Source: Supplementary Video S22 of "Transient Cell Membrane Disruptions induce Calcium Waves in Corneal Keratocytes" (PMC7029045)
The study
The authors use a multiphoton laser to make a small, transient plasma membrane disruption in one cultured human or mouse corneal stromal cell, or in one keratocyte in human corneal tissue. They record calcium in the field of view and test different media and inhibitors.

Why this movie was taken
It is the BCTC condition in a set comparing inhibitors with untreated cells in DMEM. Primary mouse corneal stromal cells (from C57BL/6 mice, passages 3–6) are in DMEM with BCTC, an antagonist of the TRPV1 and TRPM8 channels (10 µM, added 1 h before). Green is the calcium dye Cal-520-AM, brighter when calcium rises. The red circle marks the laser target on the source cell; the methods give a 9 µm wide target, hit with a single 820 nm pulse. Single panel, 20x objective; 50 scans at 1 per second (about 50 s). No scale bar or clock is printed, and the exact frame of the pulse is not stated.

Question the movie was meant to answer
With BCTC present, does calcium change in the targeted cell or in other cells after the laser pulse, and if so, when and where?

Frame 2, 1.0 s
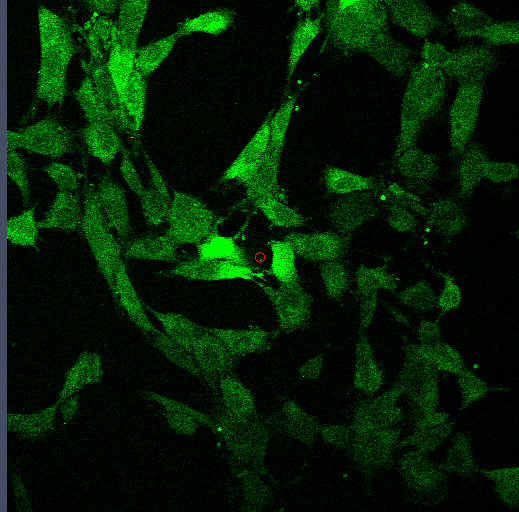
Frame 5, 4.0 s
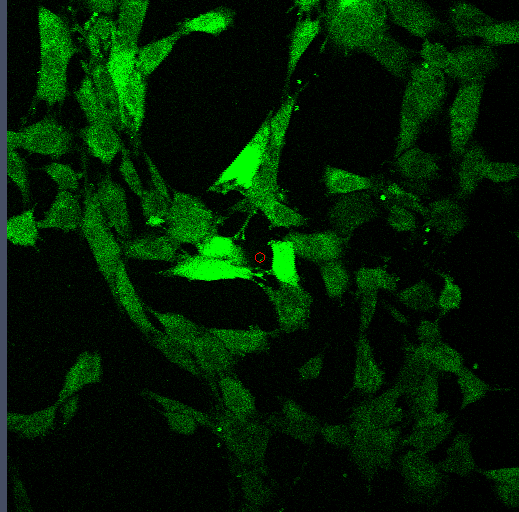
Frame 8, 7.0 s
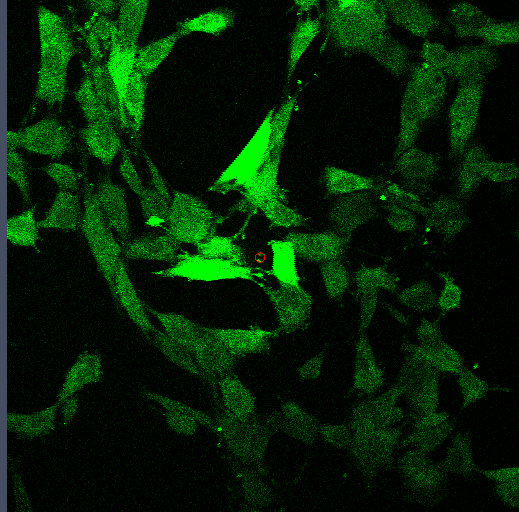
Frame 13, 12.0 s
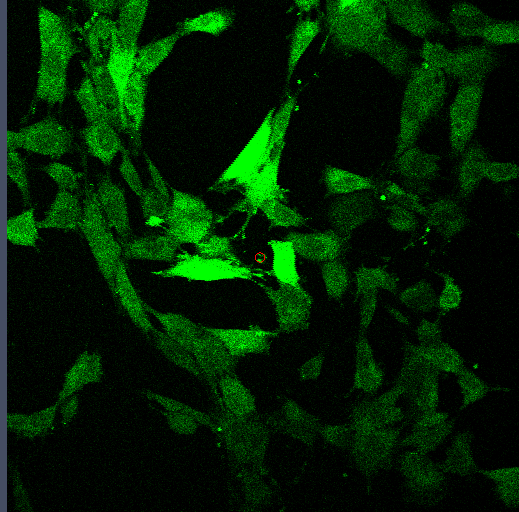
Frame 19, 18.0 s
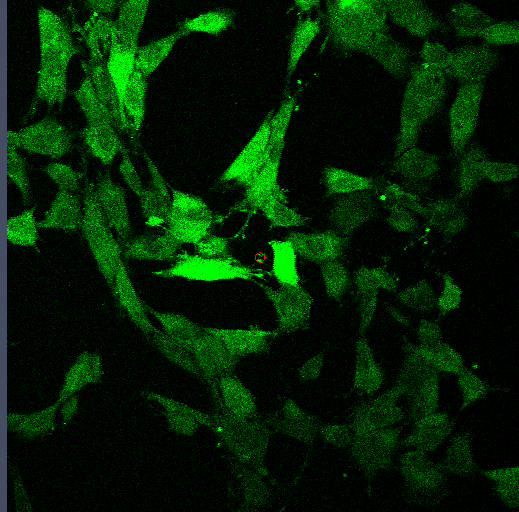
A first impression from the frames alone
Response field is one-sided: cells close to the wound behind the saturated across-gap cell stay near rest while more distant cells elsewhere fire. Seen: the across-gap cell saturates by 1 s and stays mostly saturated for about 30 s. Its abutting neighbours stay near rest, though they lie nearer the target than the triangular cell (responds 3-4 s) or the bare-gap cell (from about 5 s). Inference: neither simple isotropic diffusion to equally sensitive cells nor strong coupling among touching cells predicts this. Patchy receptor expression, selective contact through thin processes, directed release from the source cell, or a hot across-gap cell that is damaged and uncoupled could each explain it. High calcium can close gap junctions in many cells (established knowledge), so saturation could itself isolate the across-gap cell.

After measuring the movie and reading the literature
Wound calcium signal skips some near cells
After one cell was punctured by a laser, three cells on the far side of a strongly lit neighbour stayed dim while several more distant cells lit up, but two of those three did show a small late rise, and the cause was not tested.

What counts against the claim comes first. Of the three cells named as staying near rest, two show a small delayed calcium rise, and the 'one-sided' shape is not statistically secure. No test of mechanism is possible in this movie.

What is seen: a laser pulse between frames 1 and 2 wounds one mouse corneal stromal cell. The across-gap cell, 24 px from the target, reaches 2.6 times its starting brightness at 1 s and is still 2.55 times at 49 s. None of the three cells behind it (58-78 px) reaches 1.5 over its body, the paper's own threshold. Yet the triangular cell (66-95 px), bare-gap cell (81 px) and a small left element (110 px) reach 1.8-2.7 from 4-7 s. Thus distance from the wound alone does not order the responses.

The quiet cells differ. The abutting right cell has no transient. The lower abutting cell peaks at 1.21 at 12 s, and the second right-hand cell at about 1.2. None of 37 separate distant patches matches either on either measure. The second cell's rise is weaker against its early baseline (z 3.0) than its late one (7.5). Glare fades to under 1 count in the bare gap about 8-18 px from the hot cell, while these cells rise 6-11 counts, so glare cannot explain the second cell, though it may add to the lower cell's upper edge.

Quiet cells also lie at upper right and left. Shuffling labels over 15-17 regions gives p=0.02-0.12 depending on which are counted; nearness predicts response weakly (AUC 0.60-0.67).

In five sister movies, five of five have a weak patch inside 70 px and responding pixels beyond, but only three of five have a separate responding group wholly beyond 70 px. Marked lopsidedness appears in two, one of them the DMEM control, so BCTC is not needed. Nobody scored whether hot cells shield cells behind them.

Uneven cell sensitivity fits best (about 50%), because the small rises coincide with peaks in the distant responders; this is inference. Selective contacts (25%) and a damaged, uncoupled neighbour (12%) remain open. The lower cell's graded rise could be leak through contact.

Fig. 8a shows the field. The Methods traced only cells with a notable increase and counted rises of at least 50%, and the Discussion notes unclear physical connections. The nearest known result is 21% slow or absent responses to uniform ATP in urothelial cells. What remains new is a description of one field.

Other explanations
(1) Selective contacts, about 25%. For: thin bright processes near y 265-280 join the spindle region to the across-gap cell; mouse cells carry Cx43 (Fig. 6b); 18a-GA reduced curve area. Against: 18a-GA did not change responder number in mouse cells; touching R1 shows no transient. Contacts were not traced.
(2) Across-gap cell hit or damaged and uncoupled by high calcium, about 12%. For: edge 9-14 px from target centre, near the 9 um target; rise at 1 s and 2.55 at 49 s; sharp border to R1. Against: no damage or coupling measure; the lower cell's graded rise suggests some transfer or a shared signal.
(3) Directed release or flow, about 8%. For: right side quiet in S22 and partly S21. Against: upper and lower cells respond; a left cell is silent; S26 points lower right. Flow was not measured.
(4) Artefact, about 5%. Drift, bleaching and glare do not explain the pattern; poor dye response in normally bright cells is not excluded.

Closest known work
Nearest: PMC4387530 (opened), urothelial monolayers; 21% slow or absent response to uniform ATP, and non-responders after scratch wounding; same heterogeneity, different cell and wound. PMC10547170 (opened): laser-stimulated patterned astrocytes, propagation 'not equal in every direction'. PMC7029045 (opened): source, same movie, general remark only. PMC6205812 (opened): single injured osteoblast; percentage of neighbours responding tracks ATP released. PMC8248741 (opened): fraction responding and heterogeneous ATP responses in osteoblasts. PMC5640625 (opened): persistent proximal and transient distal rises in astrocytes. PMC11023258 (opened): same laboratory, corneal epithelium; retrieved passages mention no asymmetry. All read as passages except the source. Left as new: one field's description of quiet near cells, with small rises in 2 of 3, in mouse corneal stromal cells.

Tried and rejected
Rejected as main cause: drift, bleaching, glare. Not upheld: a secure one-sided field (p 0.02-0.12); complete rest of all three neighbours; need for BCTC (S21 is also lopsided). Corrected: the first null used 1,077 overlapping discs, replaced by 37 non-overlapping ones; the first repeat test was loose, so a strict one was added (3 of 5). Searches found no keratocyte report beyond the source.

